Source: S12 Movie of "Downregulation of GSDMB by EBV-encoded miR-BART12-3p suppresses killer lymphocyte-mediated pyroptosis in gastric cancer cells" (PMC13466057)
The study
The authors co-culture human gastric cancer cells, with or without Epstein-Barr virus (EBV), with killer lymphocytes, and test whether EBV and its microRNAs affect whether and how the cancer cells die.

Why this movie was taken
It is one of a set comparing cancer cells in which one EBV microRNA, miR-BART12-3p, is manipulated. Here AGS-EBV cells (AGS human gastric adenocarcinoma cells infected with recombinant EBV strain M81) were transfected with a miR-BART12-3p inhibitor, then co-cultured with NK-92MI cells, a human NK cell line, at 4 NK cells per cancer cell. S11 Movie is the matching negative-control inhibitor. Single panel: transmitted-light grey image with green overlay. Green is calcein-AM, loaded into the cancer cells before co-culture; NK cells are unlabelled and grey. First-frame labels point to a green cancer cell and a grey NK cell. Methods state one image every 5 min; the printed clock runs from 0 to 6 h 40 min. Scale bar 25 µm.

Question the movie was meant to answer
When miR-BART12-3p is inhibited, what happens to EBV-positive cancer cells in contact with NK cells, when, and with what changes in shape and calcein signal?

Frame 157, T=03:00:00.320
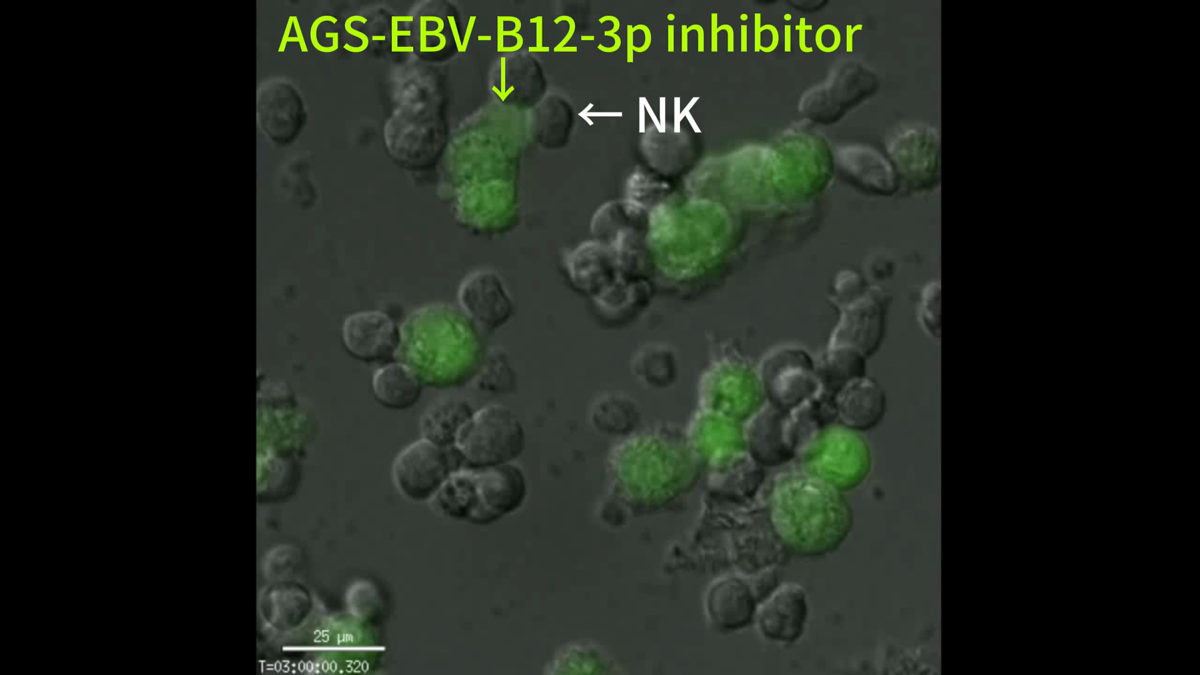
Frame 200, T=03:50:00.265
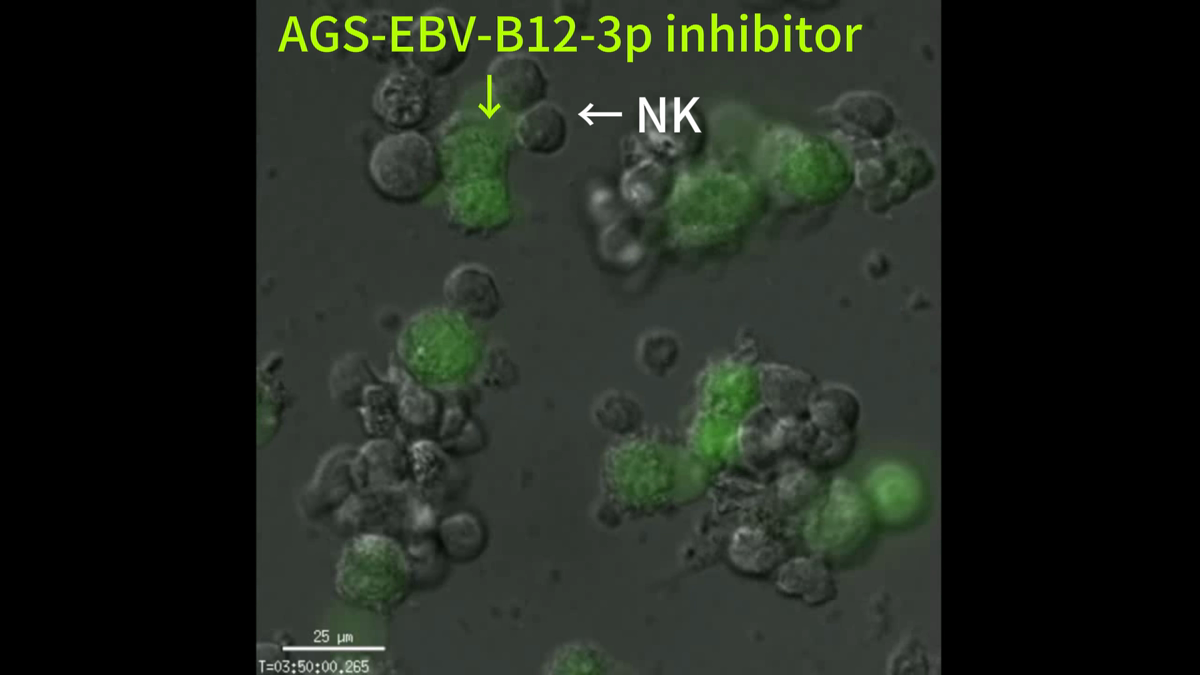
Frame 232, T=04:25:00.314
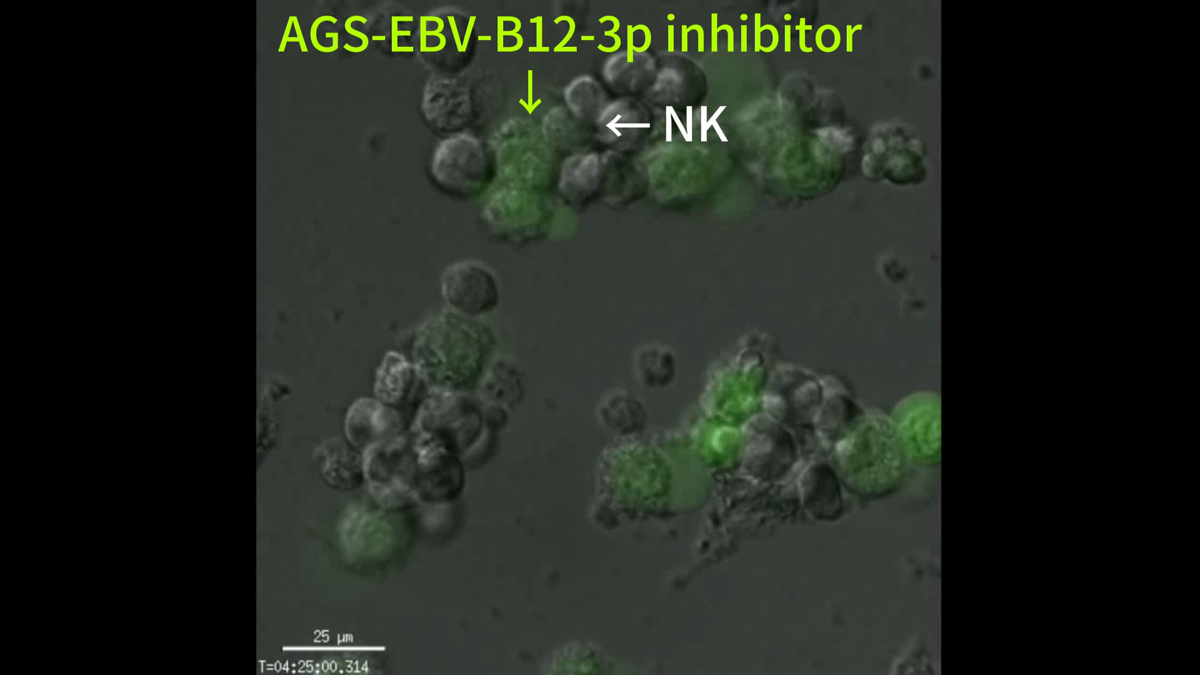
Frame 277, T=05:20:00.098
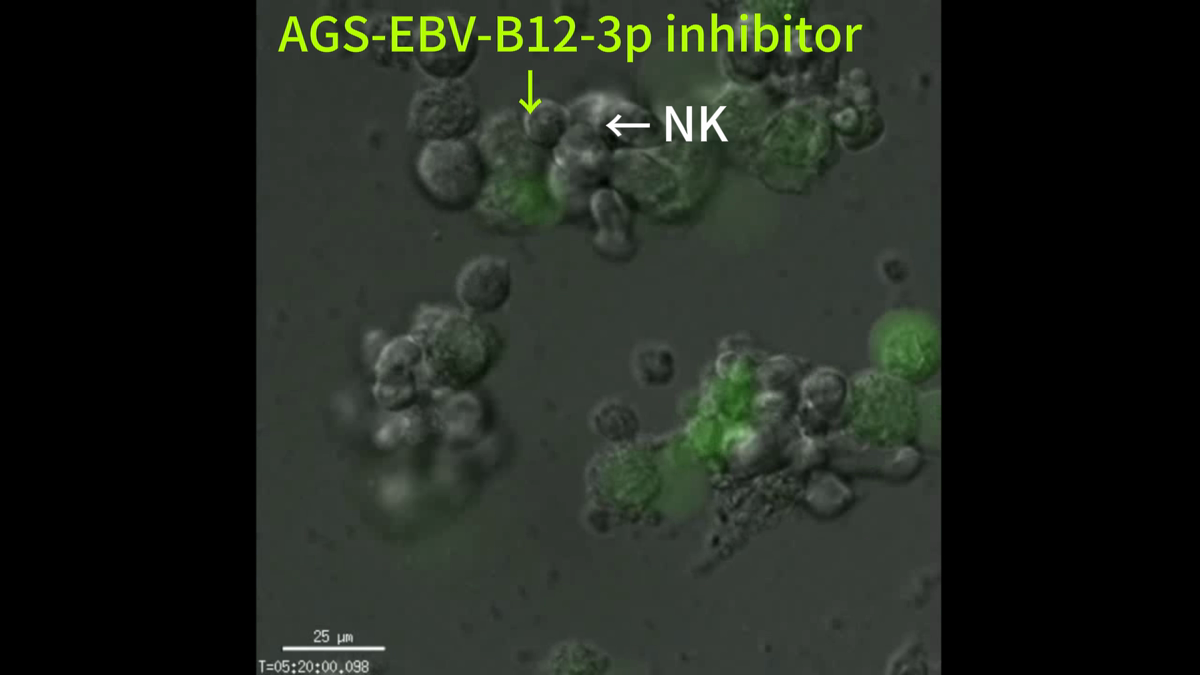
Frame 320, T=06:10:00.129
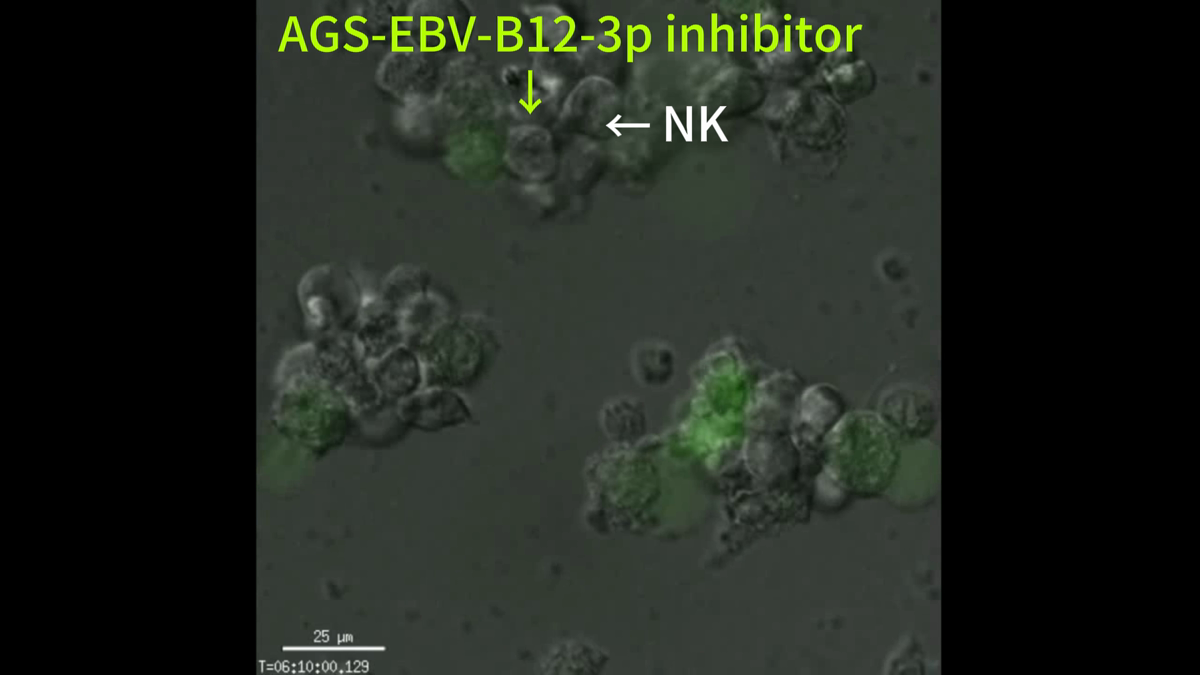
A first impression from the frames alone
Balloons hold a small dye for hours, so swelling and large-pore opening seem to be separate steps. Frames show smooth pale balloons from about 170-220 min that still hold green signal. Two lose it within 5-10 min only at about 385-395 min, and the lower-right cell still holds it at 400 min. Calcein (about 0.6 kDa) should pass through open gasdermin or perforin pores, so hours of retention do not fit a simple reading of ballooning as open-pore pyroptosis. Inference: pores may be few, transient or repaired; or osmotic swelling and cortex detachment may come first, with a separate lytic step (for example delayed NINJ1 action) ending it. Caution: if the recombinant virus in these cells carries a fluorescent reporter, part of the signal would be a large protein and retention would mean less.

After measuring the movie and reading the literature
Some killer-cell-made balloons stay nearly sealed before bursting
A few cancer cells attacked by natural killer cells carried balloons that kept a small dye for one to three hours, and in the one cell measured in full the dye then left within minutes, although in other movies the balloons emptied after only tens of minutes.

The tests that would establish mechanism were not possible here: no impermeant dye, no z-stack, no knockdown of GSDMB, NINJ1 or repair. One available test went partly against the reader: dye did fall around balloon onset. What follows is a description of few cells.

When a killer lymphocyte drives a cancer cell into pyroptosis, pores are expected to open, the cell to swell and its contents to escape. The reader noticed that S12 balloons hold calcein, a very small dye, long after they form.

That is seen in 2 of the 4 places named. Cell A grows a balloon from about 165-195 min. Its summed body-plus-balloon signal falls 21% between 150 and 180 min, then only 21% from 200 to 350 min without bleach correction, then 26% to 380 min, then 60% in the next 10 min. Balloon and body empty together and an outline remains. Cell D's balloon is still green at the end. A neighbour that empties within one interval shows that opening is obvious when it occurs. The second abrupt loss described by the reader was not found.

In virus-free AGS (S9), 3 of 3 tracked balloons kept dye for about an hour or more, so viral GFP is not the cause; however, 2 of these 3 faded gradually, and dye-poor balloons were also present. In S14, 3 of 3 cells emptied body and balloons together, but after only about 10-25 min. S1 balloons lasted about 15-35 min by eye, and S11 showed none in nine stills. Hour-long retention therefore repeats in 1 of 4 other movies opened.

A diffusion estimate with assumed constants gives one permanently open gasdermin-sized pore a drain time of about 20-35 min. Cell A's plateau is over ten times slower. This makes many open large pores unlikely in that one cell for that period; it does not exclude small or anion-excluding pores. Sealed swelling first is not established: a brief leak, resealing, then rupture fits as well or better. No molecule is identified.

Fig 6G shows this field and scores these balloons as pyroptotic; the passages read do not analyse dye retention. The nearest opened paper, PMC5682879, already separates swelling from lysis in macrophages, but there small dyes cross the membrane as swelling begins. What is left is a new setting and a longer delay in five balloons. A calcein and propidium iodide z-stack time-lapse would decide between resealing, small pores and sealed swelling.

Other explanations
(1) Early leak, repair, then terminal rupture (a version of the above). For: cell/pair ratio about 0.75 falling to 0.6, then a plateau. Against: 1 cell; repair not observed; reference pair also NK-engaged. About 0.35.
(2) Few, small or anion-excluding open pores throughout. For: gradual S9 fades (balloon 2: 46 to 6.5 over 145-230 min); a 2 nm pore would take about 270 min. Against: abrupt losses in A and S14. About 0.3, not excluded.
(3) Sealed vesicle pinched from a leaking body. Against: body and balloon empty together in 4 of 4 cells. About 0.07.
(4) Viral GFP. The source does not say whether its M81 virus carries a reporter in the passages read; a GFP-carrying bacmid is described for YCCEL1 in PMC5354655. Against: same retention in virus-free AGS (S9, 3 of 3). About 0.03 as full explanation; it may add signal in S12.
(5) Focus, bleaching or display artefact. Against: flat background and single-cell losses with a persistent in-focus outline. For caution: some D and cluster readings are focus-limited. About 0.05.
(6) Swelling death that is not gasdermin pyroptosis (perforin-only, necroptosis, secondary necrosis). No test in these movies.

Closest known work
NEAREST: PMC5682879 (opened). Same: single-cell time-lapse showing swelling separable from lysis. Differs: mouse macrophages, GSDMD, lysis within minutes; small dyes enter and GFP leaks when swelling starts, the opposite of a dye-tight balloon. It also cites maitotoxin-treated endothelial cells excluding ethidium for 4 h or more in glycine.
PMC6294780 (opened). Same: swelling about 13 min before Sytox entry, restrictive early pores proposed, then sudden rupture. Differs: macrophages, minutes, no cytosolic dye retention.
PMC9754625 (opened). Ballooning sustained when NINJ1 is silenced or glycine is added. Differs: manipulated macrophages.
PMC13345548 (opened in part; preprint). Repairable GSDMD pores, then irreversible rupture.
PMC5562680 (opened by keyword). NK-92MI killing time-lapse; no balloon data found.
PMC12779560, PMC13396504, PMC9395514 (listings only).
LEFT AS NEW: only the setting (NK-attacked gastric cancer cells) and the hour-long dye retention in 5 balloons.

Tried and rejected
Went against the reading: second abrupt loss not reproduced; dye loss at balloon onset in cell A, so "no leak before ballooning" is rejected; cell A also leaks faster at 350-380 min, before the final burst; 2 of 3 S9 balloons fade gradually; short balloons in S1 and S14; dye-poor balloons in S9.
Rejected: all fading as pore leak, since non-ballooned pair also fades from 115 to 45; viral GFP as sole cause (S9); pinched-off vesicle.
Not attempted: genotype rate comparison (one movie per condition, differing display); integrated totals for D and S9 balloons (overlapping cells, moving focus). No calls remained for further tests.
Searches for dye-retaining balloons in killer-cell targets gave no direct match; open-access titles and abstracts only.

